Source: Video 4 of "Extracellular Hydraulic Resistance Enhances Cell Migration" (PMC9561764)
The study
The authors film single mammalian cells, mainly MDA-MB-231 human breast cancer cells, crawling on flat glass in ordinary medium (DMEM, about 0.001 Pa.s) or in medium thickened with 1% methylcellulose (MC, about 1 Pa.s). They test the parts played by actin, ion transporters, water flux, vesicle trafficking and calcium in migration.

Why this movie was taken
It belongs to the tests of drugs that perturb vesicle trafficking: a Rab7 inhibitor (CID 1067700), a myosin V inhibitor (MyoVin-1) or low-dose latrunculin A, which blocks actin polymerization. Drugs were given 1 h before the thick medium was added. The cells are unlabelled, presumably MDA-MB-231, in transmitted-light DIC with a 10x objective; grey levels report no marker. Two fields are side by side. Parts are labelled 4A and 4B; which drug or control each shows, and which medium is left or right, is not stated. Frames were taken every 10 min for 5 h; the printed clock (h:min) appears to restart for 4B. Scale bar 100 µm.

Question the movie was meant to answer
Does perturbing vesicle trafficking affect how cells move, and does this depend on the viscosity of the medium?

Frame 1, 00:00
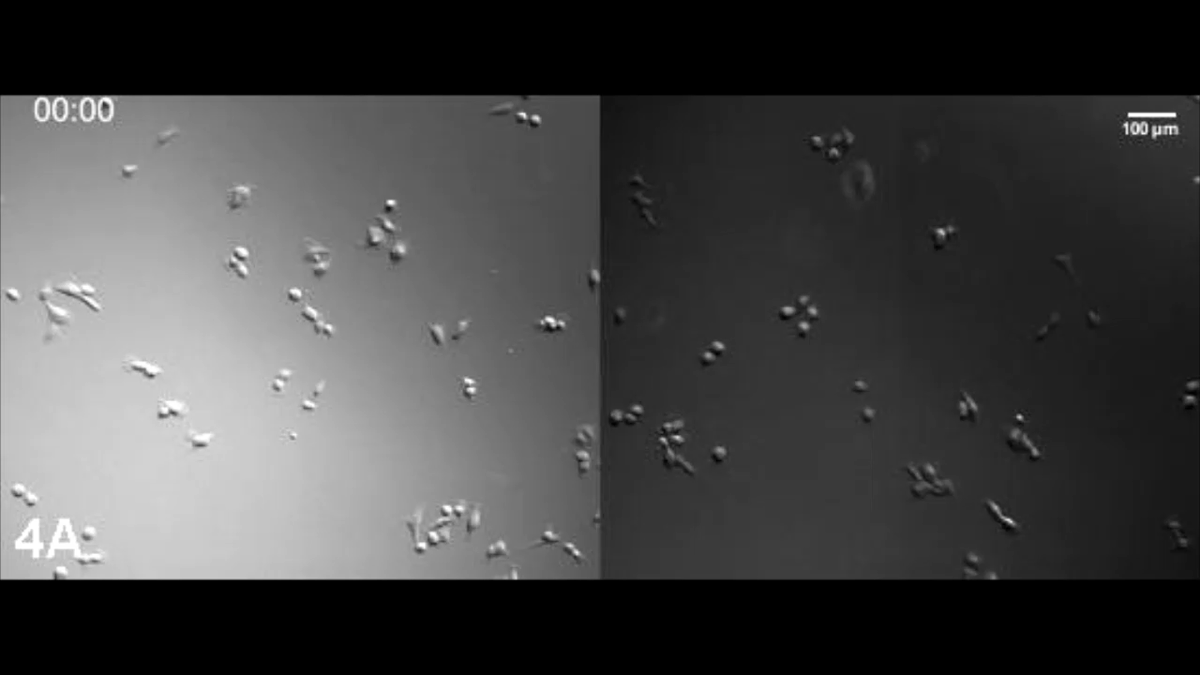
These are single, presumably MDA-MB-231, breast cancer cells, mesenchymal-like cells that crawl by a cycle of actin-driven protrusion, adhesion to the glass and myosin-powered retraction of the rear. Vesicle traffic should support that cycle: Rab7 directs late endosomes and lysosomes, while myosin V carries vesicles along actin filaments or, for myosin Vb in other work, tethers endosomes in the actin-rich periphery (PMC2533098), so together they probably help supply and recycle membrane and adhesion receptors. Thick medium resists an advancing edge, yet in other work this line and HT-1080 cells migrate faster in it (PMC13308595). The experiment asks whether that response needs vesicle transport or intact actin. Each drug had an hour to act before the thick medium was added, but which treatment or medium each field received is not stated.

At the start, both populations are sparse and mixed in shape. Many cells are compact and rounded, singly or in small clusters, so they are probably weakly spread, and a few may be in mitosis. Others are spindle-shaped or flattened with a thin margin, so some adhesion and polarity exist in both fields. In the right-hand field, one cell has a broad, fan-like end and a thin process running toward a compact neighbour, either a stretched tail or a remnant bridge between daughters. Motility cannot be judged from one frame.

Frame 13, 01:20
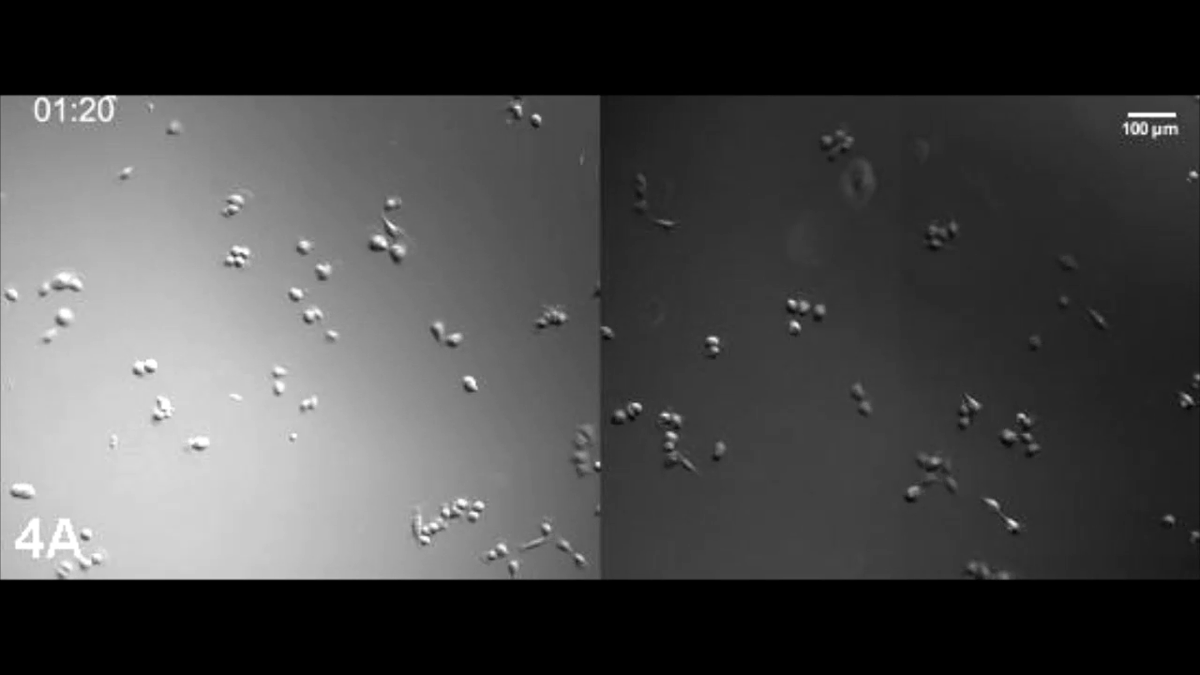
Cells in the left-hand population are withdrawing their spread margins and rounding up, while those on the right keep remodelling and moving. On the left, a flattened group near that field's outer edge loses its broad margins and thin processes within about 10 to 20 min. Other spread cells follow more slowly, and by 01:20 most are compact, though a few elongated cells persist near the lower edge. Most barely leave their starting places, so this is mainly lost spreading, not travel. Actomyosin tension is probably outpulling weakened protrusion or adhesion. Low-dose latrunculin or impaired membrane and integrin recycling could do this, but so could a medium change or handling, so rounding does not identify the drug. Not every round cell is stressed: one resolves into two bodies between 00:50 and 01:00, completing a compact quartet, probably by division.

On the right, the cells shift about 3.5 µm per 10 min against 2.5 µm on the left. Some also round, and the fan-shaped cell stays put but withdraws its process between 01:00 and 01:20. One cell leaves its column as a spindle, shifting a few tens of micrometres, and a lower pair draws apart while staying linked by a thin strand. Those cells evidently retain polarity, traction and some adhesion.

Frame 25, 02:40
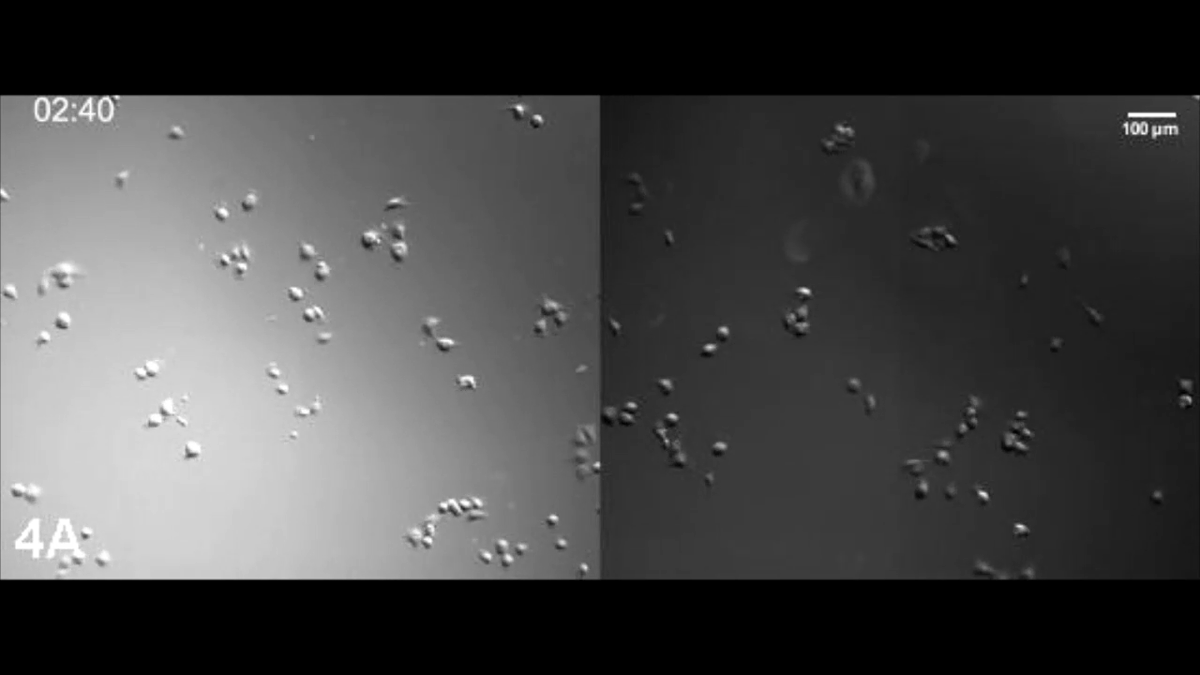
The left-hand cells now show that their rounding is at least partly reversible. The group that had lost its broad edge slowly rebuilds a thin margin from about 02:00, and a compact quartet loosens as some members elongate. One cell of an upper pair flattens by 02:00, then rounds again by 02:40, leaving the two cells apart. Actin assembly and adhesion are therefore impaired or delayed at most, not abolished. Recovery is uneven: the elongated cells near the lower edge let go of one another and round up, and a lower group becomes knobbly around 01:30 before resolving into smoother bodies with small fragments beside them. That probably reflects blebbing under cortical tension, though injury or death is possible.

On the right, the cells scatter. The linked pair loses its strand by about 01:40 and separates to roughly 100 µm, a compact lower cluster of several cells breaks up into singles and a loose chain, and a small cell near the formerly fan-shaped one crosses nearly 100 µm as it alternates between round and spindle forms. The escaped spindle moves roughly 30 µm more, rounding on the way. Typical shifts are about 4.3 µm per 10 min on the right and 2.5 µm on the left, so traction persists there. Recovery fits adaptation to drug or medium, without distinguishing them.

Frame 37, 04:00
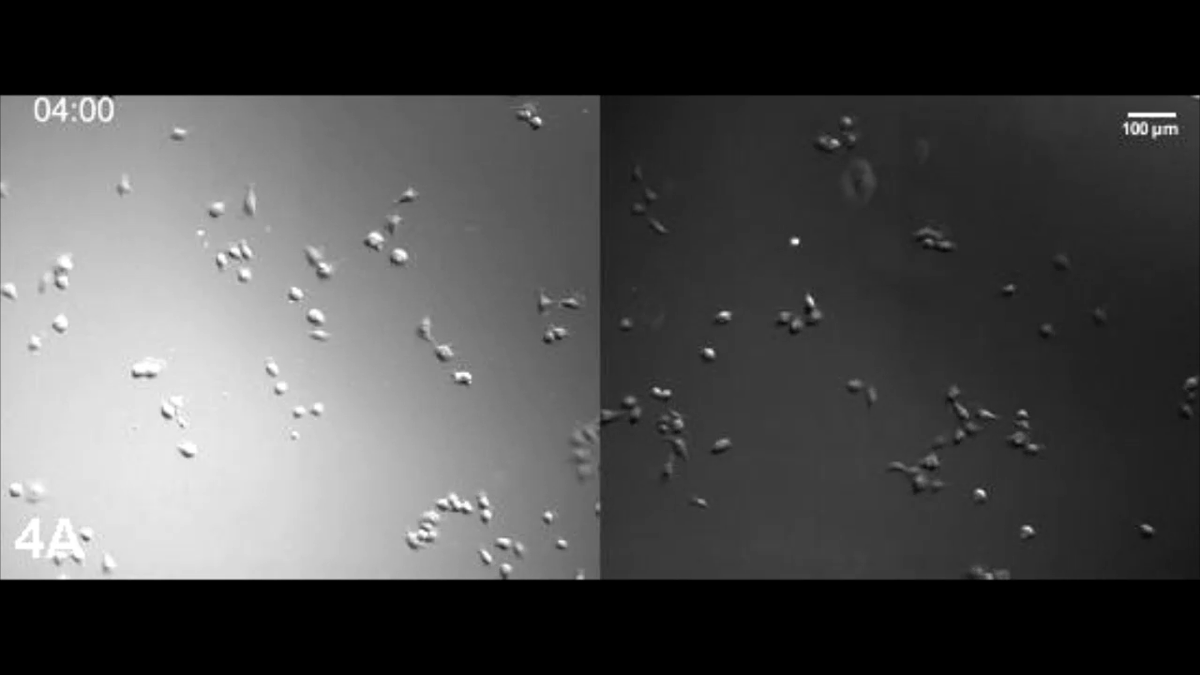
The left-hand cells keep recovering shape and start to pull on one another again, but few travel far. The quartet near that field's right edge splits into two pairs by about 03:30, the upper two staying joined by a taut strand, probably a retraction fibre or stretched contact. An upper cell draws out into a spindle, so polarity is returning. Contact-building also occurs: a pair toward the lower left closes into a tight doublet by about 03:20 and carries a thin margin by 04:00. Recovery remains unstable, because the margin rebuilt by the flattened group collapses again by 04:00. Adhesion or protrusion is apparently only just balancing contractile tension.

On the right, cells still exchange neighbours faster. A lower cluster opens from about 03:20, its members stretching as spindles toward the adjacent column to form a loose chain, while a compact group of four spreads apart. Some isolated spindles round up, so polarity is transient there too. One round cell becomes a dumbbell at 03:50 and two bodies by 04:00, probably dividing, so actomyosin can apparently still close a furrow. The difference in travel does not narrow: typical shifts remain about 3.9 µm per 10 min on the right and 2.4 µm on the left. Left-hand cells are thus regaining shape before they regain movement.

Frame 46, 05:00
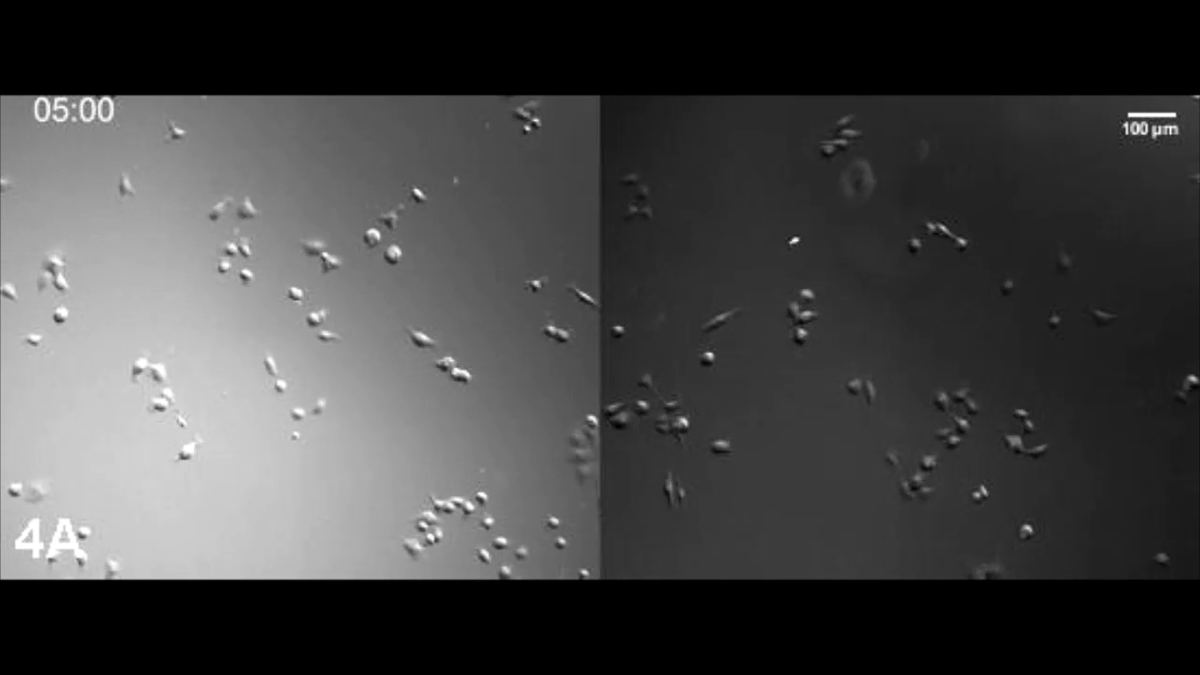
The left-hand cells regain protrusion and polarity in the last hour, although most still travel little. The taut strand joining the upper pair near that field's right edge is gone by 04:20, and one partner then becomes a spindle pointing away from the other, as if releasing a tether let its tension and protrusion align. The tight doublet at lower left domes up behind its thin margin, ruffles at 04:30 to 04:40, then opens into an arch by 04:50 reaching toward the cells below, while a round cell further down puts out short processes. These cells are therefore viable, and actin assembly is not fully blocked; adhesion is probably gaining on contraction.

On the right, a small cell stretches into a long spindle, a lone cell joins another as a parallel pair, and an upper cluster pulls apart into an arc. The earlier chain loosens as some members become compact. A cell that had stayed round since about 02:40 resolves into two bodies by 04:50, probably by division. Both fields now cycle between spreading and rounding, but the right-hand cells still shift about 4.1 µm per 10 min against 2.6 µm on the left, so shape has recovered more than travel. Drug and viscosity effects remain inseparable.

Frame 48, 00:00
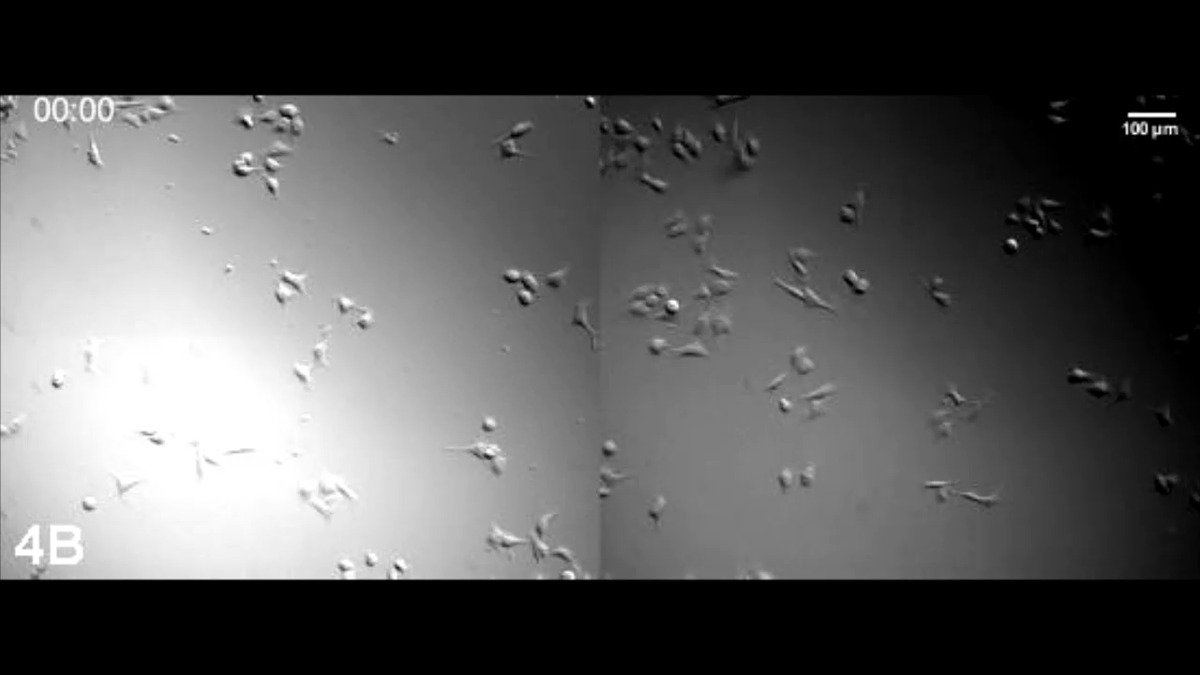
The cells now shown are a new set, in part 4B with its clock back at 00:00, so their spread shapes are a fresh baseline and not further recovery of the 4A cells. The right-hand population starts clearly better spread and more elongated than its 4A counterpart; the left-hand one is mixed, as in 4A. On the left, several cells are stellate or spindle-shaped, and one in a small cluster extends a long, thin process. On the right, flattened cells and spindles lie in loose groups, some touching end to end. Such shapes need adhesion and enough actin and microtubule support to hold processes out against cortical tension. If either field has already had its hour of drug, that treatment has not abolished spreading, although thin processes can also be tails left by poor retraction.

A few round cells, singly or beside spread neighbours, may be mitotic or weakly attached. Glare and shadow could hide thin margins, and motility cannot yet be judged.

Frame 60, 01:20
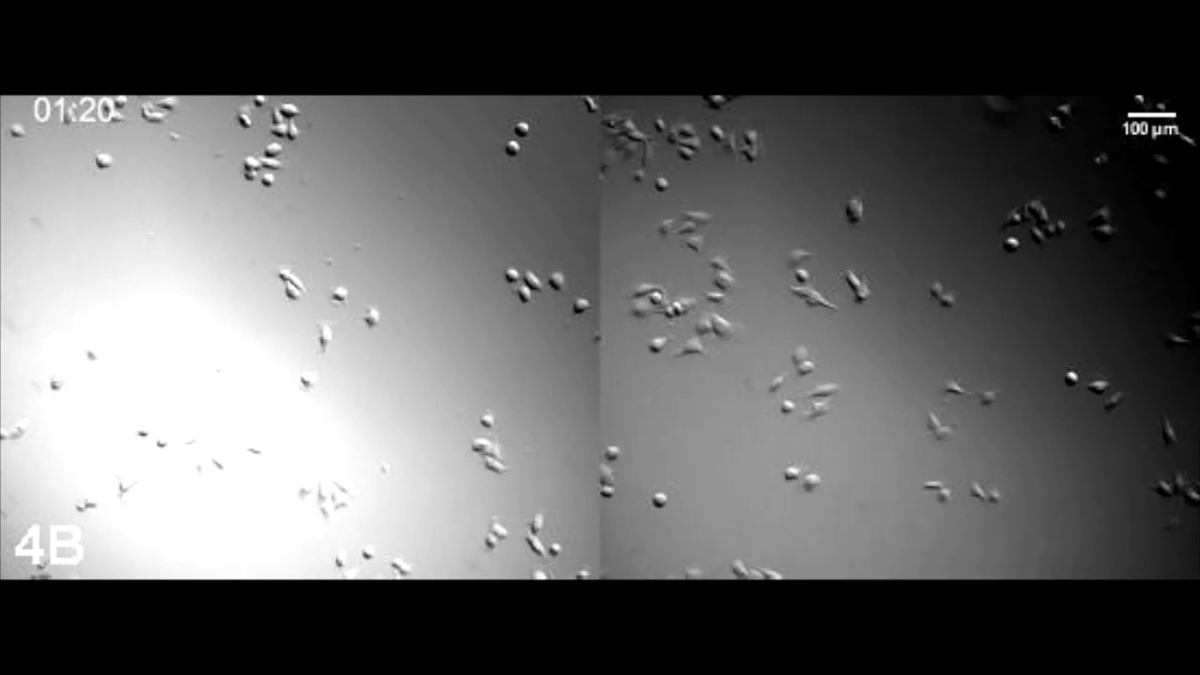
The left-hand cells lose their spread, polarised shapes one after another, while on the right some cells round and many others stay flattened. On the left, an upper spindle pair becomes two spheres by 00:20, the stellate group near the lower edge breaks into compact cells by about 01:00, and the long process in the small cluster persists until 00:50, then is withdrawn by 01:00. Cells round almost in place, so contraction apparently outpulls adhesion or protrusion support without moving the body. The staggered timing suggests each cell yields when its own anchors fail. Partial actin loss or poor integrin and membrane resupply could explain this, as could the medium change, and a few branched cells persist.

On the right, several spindles also round, one becoming a sphere by 00:50, and an end-to-end chain shortens and separates by 01:20. A round cell and an upright spindle beside it converge until they overlap at 01:20. Travel is equally small in the two fields, about 2.5 µm per 10 min on the left and 2.8 µm on the right, so the 4A difference in travel is not repeated here. One round cell on the right widens and resolves into two bodies around 01:00, probably a division, so not all rounding need be treatment-induced.

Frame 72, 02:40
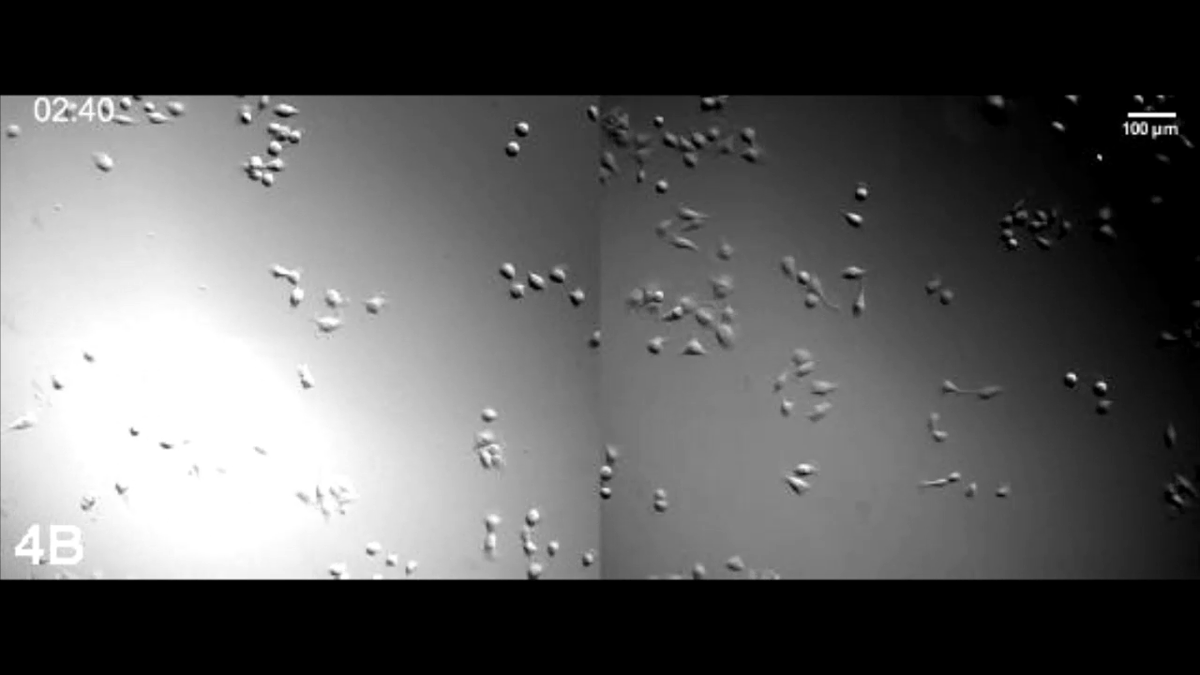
The left-hand cells begin to regain protrusion without regaining much travel. The scattered cells near that field's centre put out short, spiky processes, and one changes from an upright spindle to a flattened, ragged shape by about 02:00. One member of the nearby doublet stretches away from its partner. Actin assembly and new adhesion are therefore still possible, but protrusion in several directions probably gives little net pull. Recovery is fragile: a lower cluster spreads thin, irregular margins at 02:00 and draws them in by 02:10, while several cells toward the right edge stay spherical throughout.

On the right, a round cell at the edge of the crowded upper cluster lengthens from about 01:50, passes through an irregular bent form and is two touching rounded bodies by 02:30, probably after dividing, so cytokinesis, which needs actomyosin, apparently still works there. The two cells that had overlapped higher up come apart again by 01:40 as two round bodies, which is rearrangement and not division. Other cells draw out long processes while an adjacent spindle rounds, and typical shifts, about 2.7 µm per 10 min, are no larger than the 2.5 µm on the left.

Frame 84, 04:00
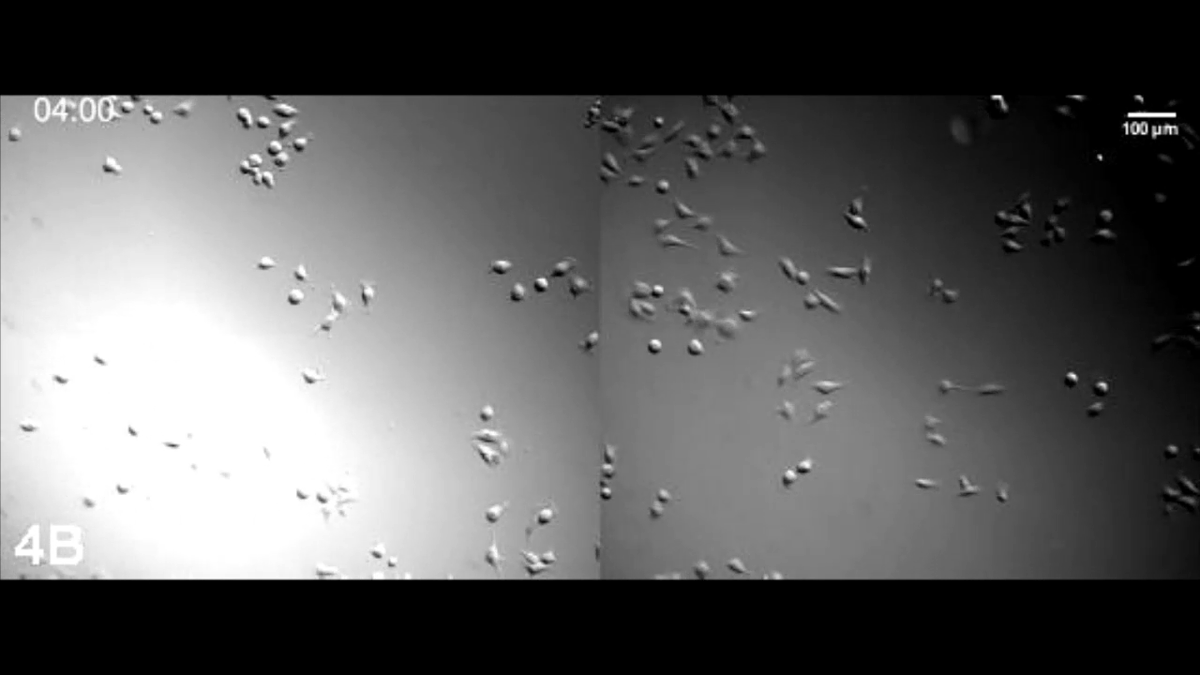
The left-hand cells move from tentative, many-sided protrusion to more ordered polarity, with still little travel. The spiky cells near that field's centre lengthen, and by 04:00 one is a spindle and two are stretched end to end. The row toward the right edge, spherical until about 03:20 to 03:40, begins to flatten. Adhesion seems to be catching up with contraction, though unevenly. A lower fan-shaped cell draws in its edge and stays tied to its neighbour by a thin strand. The upper pair, round since early on, slides tens of micrometres at 03:50 and is gone by 04:00; movement that abrupt, after hours in place, points to detachment and not crawling. The stretched member of the doublet resolves into two bodies on a thin link that parts by 03:50, so it was probably two cells or a late division, not one cell stretching.

On the right, the crowded upper cluster opens into smaller groups and a separated pair closes up. A long process is withdrawn by about 03:20, and other cells round. Neighbour exchange thus continues with modest displacement, similar in the two fields at about 2.7 to 2.8 µm per 10 min, leaving the drug and viscosity effects unresolved.

